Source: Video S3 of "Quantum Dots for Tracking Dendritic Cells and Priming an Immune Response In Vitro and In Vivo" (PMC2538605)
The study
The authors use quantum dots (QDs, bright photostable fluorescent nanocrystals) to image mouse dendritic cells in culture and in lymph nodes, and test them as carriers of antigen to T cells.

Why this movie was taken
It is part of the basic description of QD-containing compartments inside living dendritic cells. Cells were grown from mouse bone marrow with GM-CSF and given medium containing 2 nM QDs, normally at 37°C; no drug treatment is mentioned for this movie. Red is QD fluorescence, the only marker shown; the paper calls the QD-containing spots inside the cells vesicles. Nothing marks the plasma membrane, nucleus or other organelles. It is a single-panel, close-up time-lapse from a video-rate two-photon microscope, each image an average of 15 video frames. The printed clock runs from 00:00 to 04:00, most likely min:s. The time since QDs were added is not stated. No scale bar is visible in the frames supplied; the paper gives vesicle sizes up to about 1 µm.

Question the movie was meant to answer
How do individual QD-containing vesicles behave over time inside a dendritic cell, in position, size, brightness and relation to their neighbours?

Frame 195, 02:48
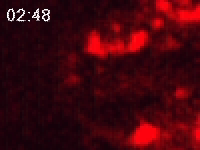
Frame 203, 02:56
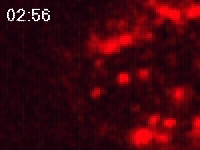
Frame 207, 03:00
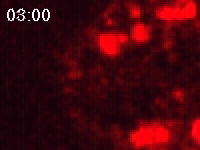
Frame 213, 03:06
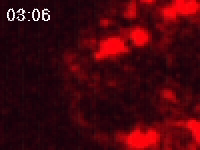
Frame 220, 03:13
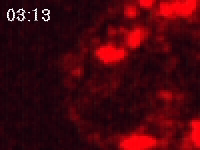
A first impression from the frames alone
A middle compartment changes partner within about three seconds and then disappears as a separate body. Seen: the rod is continuous with the bright vesicle at 02:57, a compact spot between both neighbours at 02:59, a shoulder on the edge vesicle at 03:00, and no longer distinguishable by 03:05. The edge vesicle later moves and reshapes as one body. Inference: this resembles competitive docking, where one tether releases as another captures the same compartment and fusion follows with only one partner. Why one contact commits while others reverse is unexplained. Saturation can hide two peaks, and the sequence begins just after the focus jump.

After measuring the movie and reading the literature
A spot leaves one neighbour, joins another
In one dendritic cell, a small quantum-dot-filled spot stops blending with one bright vesicle and within about three seconds blends into another, but the picture is too blurred and saturated to tell fusion from mere overlap.

What cannot be tested comes first. The movie has one colour, no membrane label, one plane and clipped brightness, so fusion, tethering and overlap cannot be told apart. There is one event, in one cell. My attempt to count similar three-body switches elsewhere missed this event at all four thresholds, so its counts are discarded.

The sequence described is real. Three quantum-dot-filled bodies form a chain: a bright vesicle, a small middle spot and a large vesicle nearer the cell edge. At 02:57 the valley from the spot to the bright vesicle is shallow (253) and that to the edge vesicle deeper (201). At 02:59 they are equal (203, 205). At 03:00 they are reversed (129, 221), and from 03:01 the spot and edge vesicle form one clipped body. Thresholded outlines give the same order. The bright-vesicle link already exists in four of four frames before the focus jump.

The spot hardly moves; the edge vesicle moves towards it, about 0.3 µm before they blend. The partner change therefore needs no more than one large vesicle jiggling into place. When I slid the edge piece of the 02:59 frame by one native pixel, the valley rose from 205 to 252; two pixels saturated it. Fusion was not built in, but this does not exclude it.

Apparent unions are common and often undone. At threshold 190 this movie gives 44 merges and 42 splits, with two components seen again in the footprint within ten frames in 36 of 44. All 5 of 5 stricter lasting unions at that threshold later split, but these do not include our event. At threshold 225 only 1 of 3 split, and the other two are cut off by the end of the movie. Against overlap, this union is never seen to undo cleanly. The stretched shape at 03:10-03:11 and the side lobe near 03:49-03:53 are suggestive only.

The paper says vesicles in this movie occasionally fuse. Fig 2G-I show an earlier event; Figs 3 and 4 show none like this. Arrows frozen at 02:30 seem to mark the edge vesicle and rod. The nearest paper I opened shows, in three dimensions and two colours, an endosome that collides with one partner, then another, and fuses with one. Another shows endosomes touching, parting and fusing later.

I commit to jiggling with overlap or contact, fusion not shown (about 60%); ordinary fusion is second (about 35%); competitive docking is about 4%. The reversal of links is seen once. Its cause is inference, and nothing here reaches beyond this one event.

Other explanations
1. Ordinary fusion of the middle spot with the edge vesicle, about 35%. For: the spot is not cleanly resolved again; the authors report occasional vesicle fusion in this movie, and arrows in the freeze at 02:30 seem to mark the edge vesicle and rod (my reading). Against: clipping prevents any content-mixing test; lobed or stretched shapes recur at 217-218 and 256-260, though a fused body can also be lobed.
2. Competitive docking (one tether releases, another captures, then fusion with only one), about 4%. For: the order of links, 1 of 1 event. Against: no tether, Rab or membrane label; the edge body's motion gives the same order; the middle-bright valley rises back to 186 in frame 211.
3. Focus-jump or splice artefact, about 1%. Duplicates are only the two annotation freezes, and the bright-vesicle link precedes frame 203 in 4 of 4 frames.

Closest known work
PMC10397212 (passages opened), the nearest: two-colour lattice light-sheet imaging; in Fig 1b endosome d collides with c, then with e, then fuses with c. Same: contact with two partners, then union with one. Differs: APPL1/EEA1 labels, 3D, whole cells; there the final partner was the first one touched.
PMC7194439 (passages opened): two endosomes approach, fail to fuse, part, return and fuse. Same: reversible contact before fusion. Differs: one pair, labelled EGF/EGFR.
PMC8186482 (passages opened): tethering, pore formation, kiss-and-run of late endocytic organelles; mechanism only.
PMC2538605 (source): reports fusion in this movie.
PMC9359993 (not opened, abstract): kiss-and-run of Rab5 vesicles.
Left as new: only that a similar-looking sequence appears once in a dendritic cell, without proof of fusion.

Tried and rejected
Three-body switch detector across S2, S3, S4, S6: failed its positive control (missed frames 204-207 at 170, 190, 210 and 225), and its counts swing with threshold, e.g. S4 164 / 5 / 0 at 120 / 170 / 210; discarded, including the lower S6 count after nocodazole, where S6 is also dimmer.
Focus jump as cause: rejected, link precedes it. Duplicate frames: annotation freezes only.
Flux conservation as a fusion test: unusable with clipping and changing focus. The earlier 00:33-00:46 event as an unsaturated control: blob areas and peaks fluctuate too much.
Merge/split counts vary with threshold and noise and S6 mixes drug and control frames, so they give a base rate of ambiguity only. The shift simulation assumes additive light and a hand-placed cut; it shows that fusion is unnecessary, not absent.

